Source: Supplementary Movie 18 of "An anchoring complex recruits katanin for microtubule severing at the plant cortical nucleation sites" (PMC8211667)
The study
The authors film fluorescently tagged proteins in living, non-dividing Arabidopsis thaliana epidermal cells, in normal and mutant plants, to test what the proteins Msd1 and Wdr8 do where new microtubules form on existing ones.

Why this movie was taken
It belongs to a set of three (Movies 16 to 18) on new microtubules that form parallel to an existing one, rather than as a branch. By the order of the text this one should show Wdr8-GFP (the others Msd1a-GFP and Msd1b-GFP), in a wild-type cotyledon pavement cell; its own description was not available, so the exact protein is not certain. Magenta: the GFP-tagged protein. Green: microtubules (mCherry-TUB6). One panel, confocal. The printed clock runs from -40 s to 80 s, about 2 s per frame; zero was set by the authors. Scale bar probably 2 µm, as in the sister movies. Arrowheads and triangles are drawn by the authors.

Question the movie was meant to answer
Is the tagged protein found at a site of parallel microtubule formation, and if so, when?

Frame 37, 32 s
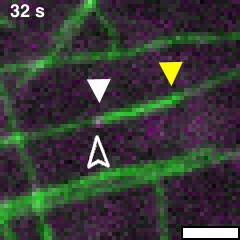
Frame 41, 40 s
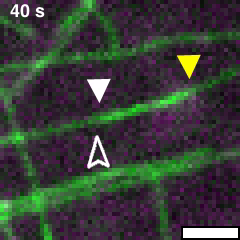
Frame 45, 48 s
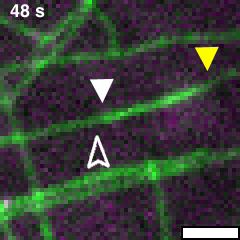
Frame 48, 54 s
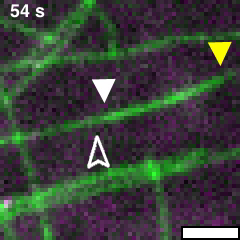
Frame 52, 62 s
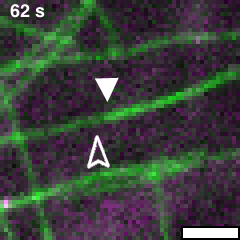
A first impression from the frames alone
Lag between abrupt loss of the tagged protein and any recession of the daughter's trailing end. Frames: the spot is strong at 30 s, a trace at 32 s and absent by 34 s. The bright tubulin stretch still starts near the old origin for at least 10-15 s. It then moves about 0.4-0.5 µm away, mostly between about 58 and 70 s, and holds to 80 s. Knowledge: the Msd1-Wdr8 complex is linked to katanin recruitment and minus-end tethering. Inference: the protein may leave before the cut, or a cut end may be capped (SPR2 or retained gamma-tubulin) before it shrinks. The loss of this protein would then not be the same event as release. The white triangle is the authors' estimate, and the shift is only a few pixels.

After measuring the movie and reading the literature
Anchor protein leaves before the end visibly shrinks
In one filmed event in one plant cell, a protein marking the birthplace of a new microtubule vanished within about four seconds, and the microtubule's rear end began to shrink visibly about seven seconds later, a gap so short that no delay at all cannot be ruled out.

First, what could not be tested. Showing that the protein leaves before the cut needs Wdr8, katanin and gamma-TuRC in one film, many events, faster frames, and katanin and spr2 mutants. None is available. The test that could be run, repetition, came out against a general lag: 0 of 3 other movies of this complex show one clearly.

A new microtubule in the plant cortex often starts on an older one. The Msd1-Wdr8 complex sits at its base, holds its rear (minus) end and brings in katanin, which cuts it free. The question was whether the complex leaves when the end is released.

Seen in Movie 18 (Wdr8-GFP), 1 event: the spot is at full strength at 30 s, about half at 32 s and gone at 34 s. The rear end stays within about 50 nm until 46 s, then moves back, reaching 0.36 um at 72 s before partly returning to 0.25 um at 80 s. The best start of motion is 39 s (35-43 s). Simulated data without any lag gave 34-41 s, so about seven seconds is the best estimate but zero is not excluded; a lag of 14 s or more is unlikely. The first reader was right about loss and late motion, but overstated the lag and the shift. Early fits suggest motion even before loss, probably a fitting problem, not disproved.

Elsewhere: in Movie 17 (Msd1b) the end recedes around or before loss at 30-32 s and passes 1 um. In Movie 3 (Wdr8, branch) it is apart within 0-4 s of the spot fading. Movie 16 (Msd1a) ends 10-12 s after loss with a static, noisy end. In Movie 11 the nucleator marker MZT1 is gone by 100 s and the end plainly apart by 120 s, by eye. In Movie 19 the authors mark the detached end at 182 s while katanin is still marked present at 196 s: the opposite order.

The ordinary reading, inferred, is release near the time of protein loss, then slow and uneven shrinkage. The authors already argue this for katanin: lost before visible shortening in 67% of 30 events, same frame in 30%; Msd1a and MZT1 also vanish together. This event is printed as a kymograph in Supplementary Fig. 5c, without comment on the lag. What remains new is one measured interval. SPR2 papers that might bear on it could not be opened.

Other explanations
1. Detection limit alone, no pause (about 25%). For: zero-lag simulations give hinges of 34-41 s, which include the observed 39 s; a post-loss-only fit does not reject 34 s. Against: slope near zero over 32-46 s; a fit over 22-80 s with hinge at 32 s is worse (41396 against 32839).
2. Wdr8 leaves before the cut, tether loss and release being separate steps (about 8%). For: not excluded in Movie 18; mutants lacking the complex still release daughters. Against: 0 of 3 same-complex movies shows a clear lag, 2 of them show recession at or within about 4 s of loss; katanin recruitment there depends on Wdr8.
3. A cap (SPR2 or retained gamma-TuRC) holds the cut end: one possible cause of the pause in the best explanation, not counted separately. For: abstracts say SPR2 binds and stabilises new minus ends. Against retained gamma-TuRC: MZT1 leaves with Msd1a. Untested here.
4. Fixed end with a false shift from drift, bleaching or mother brightness (about 3%). Against: drift under 0.1 px, two edge estimators agree, edge moves in the kymograph. For: partial return of the edge at 72-80 s.
5. GFP glow biases the onset (about 4%). Against: green at the spot changes only 110 to 104 at loss. For: early fits drift before loss.

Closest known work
Nearest, opened: PMC8211667 (the source). Same complex, cells and this event; reports and explains the protein-loss-before-shortening lag for GFP-KTN1 at branches, and joint loss of Msd1a and MZT1. Left as new: only a measured Wdr8-loss-to-recession time in 1 parallel event. Opened in passages: PMC10095862 (review): the complex tethers minus ends and recruits katanin; the passages read give no lag. Abstract only: PMC10756542 (SPR2 binds new minus ends after severing) and PMC10940162 (CAMSAPs and gamma-TuRC in vitro). Could not be opened: PMC5839793, PMC5860991, PMC10980349, so a lag reported there is not excluded.

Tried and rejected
First line trace ran off the mother, replaced. Fits including 12-20 s gave a hinge at 14 s, before protein loss; set aside for the stated reason, not disproved. Movie 16 edge scatters from -103 to +69 nm in a multi-microtubule bundle, so its static end is weak evidence. Movie 17 edge jumps by over 200 nm at 38-40 s, lies near a crossing, and the movie drifts up to 0.3 px late, so its onset (20-31 s) is soft. Movie 3 trace failed near the junction and was judged by eye; Movie 11 was also judged by eye. Movie 19 was only viewed as selected frames.

